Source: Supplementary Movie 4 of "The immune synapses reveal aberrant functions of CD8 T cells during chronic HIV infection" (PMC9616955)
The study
The authors place human CD8 T cells, isolated from the blood of people with and without HIV, on glass-supported planar lipid bilayers that mimic a target cell surface. The bilayers carry anti-CD3 antibody, which engages the T-cell receptor complex, and ICAM-1, the ligand of the integrin LFA-1. They study the contacts the cells make with this surface.

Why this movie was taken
It is part of the basic description of how individual CD8 T cells behave on the bilayer. It is the bright-field (transmitted light) view of one cell; the companion Movie 3 shows the same cell's fluorescence and interference reflection images. There is one panel, in greyscale, with no fluorescent marker shown. The bilayer lies flat beneath the cell. Images were taken on a confocal microscope with a 60x objective at 37 °C, every 2 min for 30 min (16 frames). No clock or scale bar is visible in the frames supplied. The donor's infection status is not stated for this cell.

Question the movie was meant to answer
What do the shape and position of a CD8 T cell do over time on a bilayer carrying anti-CD3 and ICAM-1?

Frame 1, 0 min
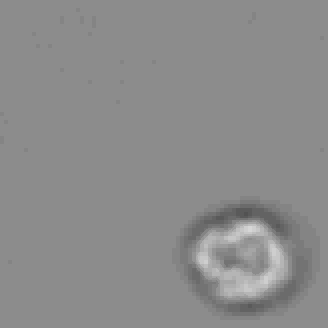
A single human CD8 T cell sits on a fluid lipid bilayer that stands in for the membrane of a target cell. Two surface systems of the T cell can grip it: the T-cell receptor complex, engaged by anti-CD3, and the integrin LFA-1, which binds ICAM-1. In T cells generally, receptor signalling drives actin polymerization and switches LFA-1 to high affinity, so the cell flattens and can build a symmetric, stationary synapse with a ring of LFA-1 around central receptors. If that symmetry breaks, actin protrudes on one side, myosin contracts the rear, and the cell crawls while still signalling, a motile contact called a kinapse. The movie asks which course this cell takes: stopping and spreading, or polarizing and moving.

At this moment the cell is compact and only mildly irregular, with shallow indentations in its outline and a slight lobe on one side, but no broad thin lamella or trailing uropod that would mark a direction of travel. Its thick, refractile edge suggests a body still fairly rounded above the bilayer, though focus also shapes that rim. Bright-field cannot show receptor or integrin engagement, so how tightly the underside adheres, and how long it has been in contact, remain open.

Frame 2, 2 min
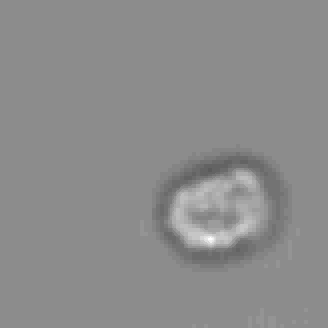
The T cell has not settled in place: within two minutes its whole body shifts by somewhat more than half its width, and its outline remodels as it goes. The earlier indentations are gone and a rounded lobe projects to one side, more across the path than along it, so it is not a clear leading edge. Part of the outline has lost its sharp refractile rim, which could mean thinner cytoplasm there or a change of focus.

The companion interference reflection images of the same cell show only a few point-like close contacts under the body, about 5% of its footprint, with a first faint accumulation of anti-CD3 beside them. Such points could be microvillus tips; T cells are known to probe surfaces with microvilli (PMC10036606). There is no ICAM-1 accumulation to suggest LFA-1 traction. The body is therefore poorly attached, and it may be swaying or rolling on these points as easily as crawling. Stage drift cannot be excluded for this one step, though drift would not reshape the cell.

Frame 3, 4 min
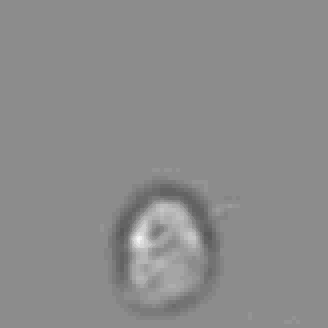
The T cell makes its first lasting hold on the surface while its body moves away. A faint, short strand now leaves the cell on the side it is departing, and the companion fluorescence shows a compact anti-CD3 cluster at the strand's outer end, close to where the first faint accumulation lay under the cell at 2 min. Receptor complexes bound to anti-CD3 have therefore probably gathered at one point, and the membrane there stayed behind as the body left.

The body travels about two-thirds of its length, away from the 2 min lobe, so that lobe was not a lasting front. It is now pear-shaped, with a broad, lower-contrast end lying partly toward the direction of travel, as if the cell were thinning or tilting there. Actin protrusion and actomyosin contraction may both shape it, but interference reflection shows just one small close contact under the body and no broad adherent front. The cell is not spreading a synapse; passive swinging of a barely attached body remains possible.

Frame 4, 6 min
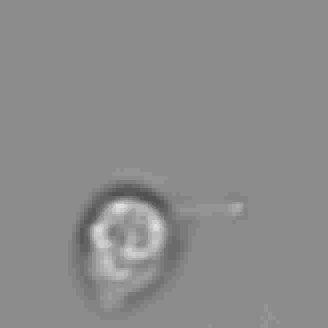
The T cell's body keeps relocating but is now visibly tethered to the spot behind it. It moves by a third to a half of its width, mostly sideways to the pear axis seen at 4 min, so the broad end I suggested as a front did not lead. The strand of 4 min has been drawn out into a thin process, most of a cell width long, ending in a small knob. In the companion movie the anti-CD3 cluster lies exactly at that knob and has not moved since 4 min, so stage drift does not explain the body's motion, and debris is unlikely. This is probably a membrane tether or retraction fibre held by receptor complexes bound to anti-CD3; ICAM-1 is not enriched there.

The thick part of the cell has rounded up, while a lower-contrast skirt spreads beside it and tapers to one end. The skirt does not clearly face the direction of travel, and interference reflection shows only a small contact under the body. Adhesion is therefore firm at one point and weak elsewhere, so the body stays free to move.

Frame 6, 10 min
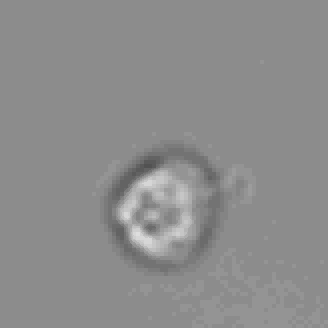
The T cell's body swings away and then back toward its anchor. It first shifts slightly farther off while the thick body elongates and the tapered skirt disappears, and a low-contrast margin appears on the side facing the process. Over the next two minutes the body moves well over half its width, roughly that way, with the margin still facing forward and the thick, refractile edge opposite.

That shape resembles a crawling cell with an actin-rich front, but the companion interference reflection argues against a firmly adherent one: at 8 min the close contact lies under the thick body, not under the margin, and at 10 min almost the only contact left is the process tip. The margin may be a thin protrusion held off the surface, or the cell body leaning.

The process turns wavy before the body returns and then folds into a short loop beside the cell, while its tip and the anti-CD3 cluster beneath it stay in place. A slack fibre cannot have been pulling the body back throughout; more probably it buckled and folded as the body approached.

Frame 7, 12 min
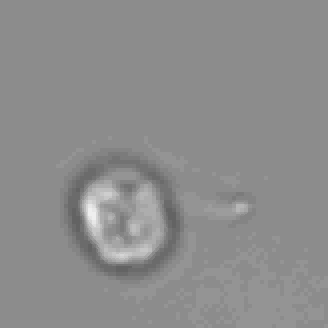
The T cell's body swings out again, abandoning the side it had been leaning toward: it moves by about a third to half its width away from the anchor, and the low-contrast margin that faced the process at 10 min is largely gone. The cell is more compact, with its strongest refractile edge on the side it is moving toward, so no thin lamella visibly leads this step.

The loop has straightened into a faint strand ending in a bright knob well clear of the body. The companion anti-CD3 cluster under this tip is larger than at 4 min and has barely moved, so the earlier loop was the slack fibre arching beside a fixed tip, and the fibre has drawn out again as the body left.

A second anti-CD3 cluster, with its own close contact, now appears under the body. The cell is therefore gaining a second receptor-rich attachment rather than letting go, but both are small points and together they cover only about a tenth of its footprint, too little to hold the body still.

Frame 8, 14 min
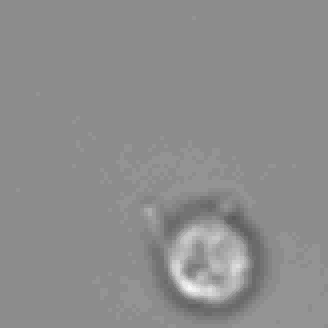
The T cell's body swings over by about a full cell width in two minutes, back toward its first anchor, while two attachment points hold. It arrives rounder and more compact, with a refractile rim almost all the way round and no visible thin front, so it is not spreading into a broad synapse. Probably cortical actomyosin tension keeps the poorly attached body rounded while it swings or rolls; crawling hidden between frames is not excluded.

A short strand with a faint knob now trails within the 12 min footprint, and the companion movie places the second anti-CD3 cluster, which lay under the body at 12 min, at that knob. The strand is therefore a second tether drawn out as the body left, not the first process swung round. The small spot at the cell's opposite edge coincides with the first anti-CD3 cluster, so the old tip is still held. Interference reflection is dark at both spots and only weakly elsewhere under the body, which is consistent with a body standing off the bilayer, moored by receptor-rich points.

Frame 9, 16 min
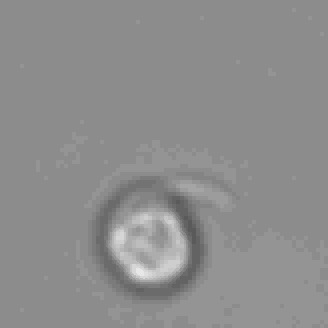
The T cell's body swings back by about three-quarters of its width, over the place where the short strand lay at 14 min, and so shuttles between its two attachments instead of crawling away. A narrow, low-contrast cap has reappeared beside the thick body, but it lies mostly sideways to the step and is not a convincing leading edge.

A process about two-thirds of a body width long now runs from the cap's side, broader and less sharply knobbed than before. Its far end lies at the small spot seen at the cell's edge at 14 min, and the companion movie shows the first anti-CD3 cluster there. The old tip has therefore stayed held, and the membrane was drawn out again as the body left. The 14 min strand is no longer distinguishable because the body has come back over it: the second anti-CD3 cluster lies under the body's edge.

The two clusters are now clearly closer together than at 12 min. Probably the cell is drawing its receptor-rich points together, which the fluid bilayer allows.

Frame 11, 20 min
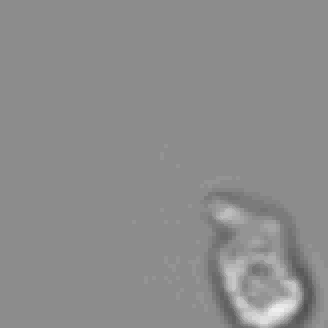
The T cell brings its attachments together into one anchor, and its body then swings to a new side of it. At 18 min the thick body has barely moved, while a broad, low-contrast margin spreads over the area where the process lay and a rounded lobe extends at one end. By 20 min the body has moved more than its own width toward that side. A protrusion therefore did precede the move, probably built by actin, but grip along it is not shown: interference reflection finds close contact only at the two anti-CD3 clusters in one corner of the margin and weakly at the lobe, and ICAM-1 is not enriched, so LFA-1 traction is unsupported.

In the companion movie the two clusters, nearly touching at 18 min, have merged by 20 min. That larger cluster lies under the knob of the tapering tail that now trails from the thick body. The anchored corner of the margin has thus become a uropod-like tail around the persistent attachment. A new small anti-CD3 cluster appears closer to the body. The cell partly meets the image edge, so a thin front beyond it could be missed.

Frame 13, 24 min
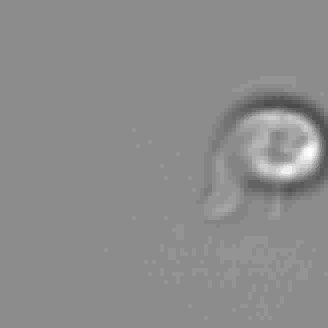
The T cell's body swings to the other side of a spot it does not let go of. By 22 min the body has moved back by about a third of its width and become elongated, with a lower-contrast end pointing roughly where it goes next; its blurred outline suggests focus change or that the body is partly lifted. Over the following two minutes it travels more than a body width that way. A new protrusion may have led, but under the body interference reflection shows only small contacts, so this is more a swing about a mooring than a crawl on a spread front.

The tail's knob is round at 22 min and becomes the broader end of a curved process at 24 min, yet stays almost in place throughout. The merged anti-CD3 cluster lies beneath it with the darkest interference contrast, so the hold is probably through receptor complexes bound to anti-CD3; ICAM-1 is not enriched. A second, short stub trails from the body to another, smaller anti-CD3 cluster, so it too is probably a tether. The rounded body shows no symmetric spreading or arrest.

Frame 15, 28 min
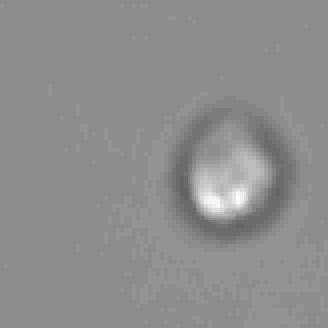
The T cell's body keeps swinging around its attachment and then comes back on top of it. By 26 min it has moved about its own width around the tail's tip, and the curved process has become a straight strand joining tip to body. The tip and the large anti-CD3 cluster beneath it stay in place, so the strand looks pulled into line by the departing body, which favours a tail held by receptor bonds to anti-CD3 over a freely extended protrusion. The short stub is no longer distinguishable because the body has moved over it; its smaller anti-CD3 cluster is still present at the body's edge.

By 28 min the body has reversed by about a width and covers the anchor, with no process visible, so the cell probably reabsorbed or folded up the fibre. The smaller cluster has moved in beside the large one, so the attachments are again converging. The cell is pear-shaped, with its thick end over the clusters and a lower-contrast taper opposite. Its softer outline fits a body standing up and out of focus above a small base, so the taper is not firm evidence of a front, nor the return evidence of arrest.

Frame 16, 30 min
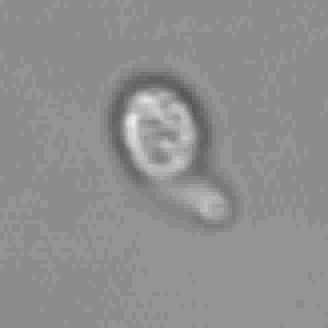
The T cell's body swings off its anchor again, ending the movie unarrested and with its clearest head-and-tail shape. It moves most of a body width, obliquely toward the side of the 28 min taper. The body is now a compact oval, with internal texture visible again and no broad thin front ahead. Behind it trails a thick, blunt tail, about half as broad as the body and uropod-like, unlike the earlier thin strands.

The tail's end lies on the anchor. In the companion movie it carries a single large anti-CD3 cluster, the smaller neighbour of 28 min having apparently merged into it, while the body itself touches the bilayer only at a small point. The tail is therefore probably held through receptor complexes bound to anti-CD3, not dragged behind a cell crawling on a spread front.

Over 30 min the body travelled roughly ten of its own widths, yet once the anchor had formed it stayed within about one and a half widths of it. The cell built a small, receptor-rich attachment and wobbled around it without spreading a symmetric synapse. Two-minute sampling hides the path between positions, and bright-field alone cannot show what bonds hold the tail.

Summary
A T cell's contact with a target surface depends on where its receptors and integrins grip. In T cells generally, broad adhesion gives a stationary, symmetric synapse, and a polarized adherent contact crawls as a kinapse. This cell did neither. It began compact (0 min), and by 4 min a faint strand led to a point where, in the companion fluorescence of the same cell, anti-CD3 had clustered. The body swung away from this point (6–8 min), back (10 min) and out again (12 min), drawing the fibre straight, then slack. A second anti-CD3 cluster formed under the body at 12 min and became a second tether at 14 min. The two attachments converged and merged by 20 min under the knob of a uropod-like tail. The body then swung round that tail (22–26 min), stood over it (28 min) and left again with a thick tail still anchored (30 min). Interference reflection shows close contact only at small spots, about 2–19% of the cell's footprint, so the body probably stands off the bilayer and wobbles around a receptor-rich mooring.

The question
On anti-CD3 and ICAM-1, this CD8 T cell kept a small, lasting attachment while its body stayed mobile and changed shape throughout. It was rounded (14 min), pear-shaped (4 and 28 min) or elongated and tailed (20 and 30 min), and moved up to about a body width or slightly more between frames (14, 20 and 24 min). The body's path added up to roughly ten body widths, but once the anchor formed it stayed within about one and a half widths of it. No spread, stationary contact was visible. For comparison, the study's mature-synapse cell formed a close contact larger than the cell's outline with strong ICAM-1 accumulation, neither of which this cell shows.

Bright-field answers for outline and position at 2-min intervals. The attachment sites come from the companion movie. The forces that move the body, whether actin, myosin or passive swaying, are not reported, and one cell of unknown donor status cannot be generalized.

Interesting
The process tip and the first anti-CD3 cluster coincide from 4 min to the end. The cluster holds still from 4 to 10 min, then slides by about a third of a cell width as it merges with a second one, and the anchor's area grows about fivefold. I am confident of this, so debris or stage drift is unlikely. It suggests that receptor clusters can moor a T cell. Test it by washing in soluble anti-CD3 competitor, or by releasing the ligand, and asking whether the body floats free.

ICAM-1 is not enriched at the clusters or under the body, so weak LFA-1 engagement may be why the cell did not spread. Confidence is moderate, because low levels would be missed. Activate LFA-1 with manganese or an activating antibody and ask whether the same cells flatten.

A broad margin at 18 min preceded the body's swing at 20 min, and its anchored corner became the tail. Whether actin drives these swings is uncertain. Image an actin reporter and the cell's side profile every few seconds, and inhibit myosin II or ROCK. Staining ERM proteins and CD44 would show whether the thick tail at 30 min is a true uropod.

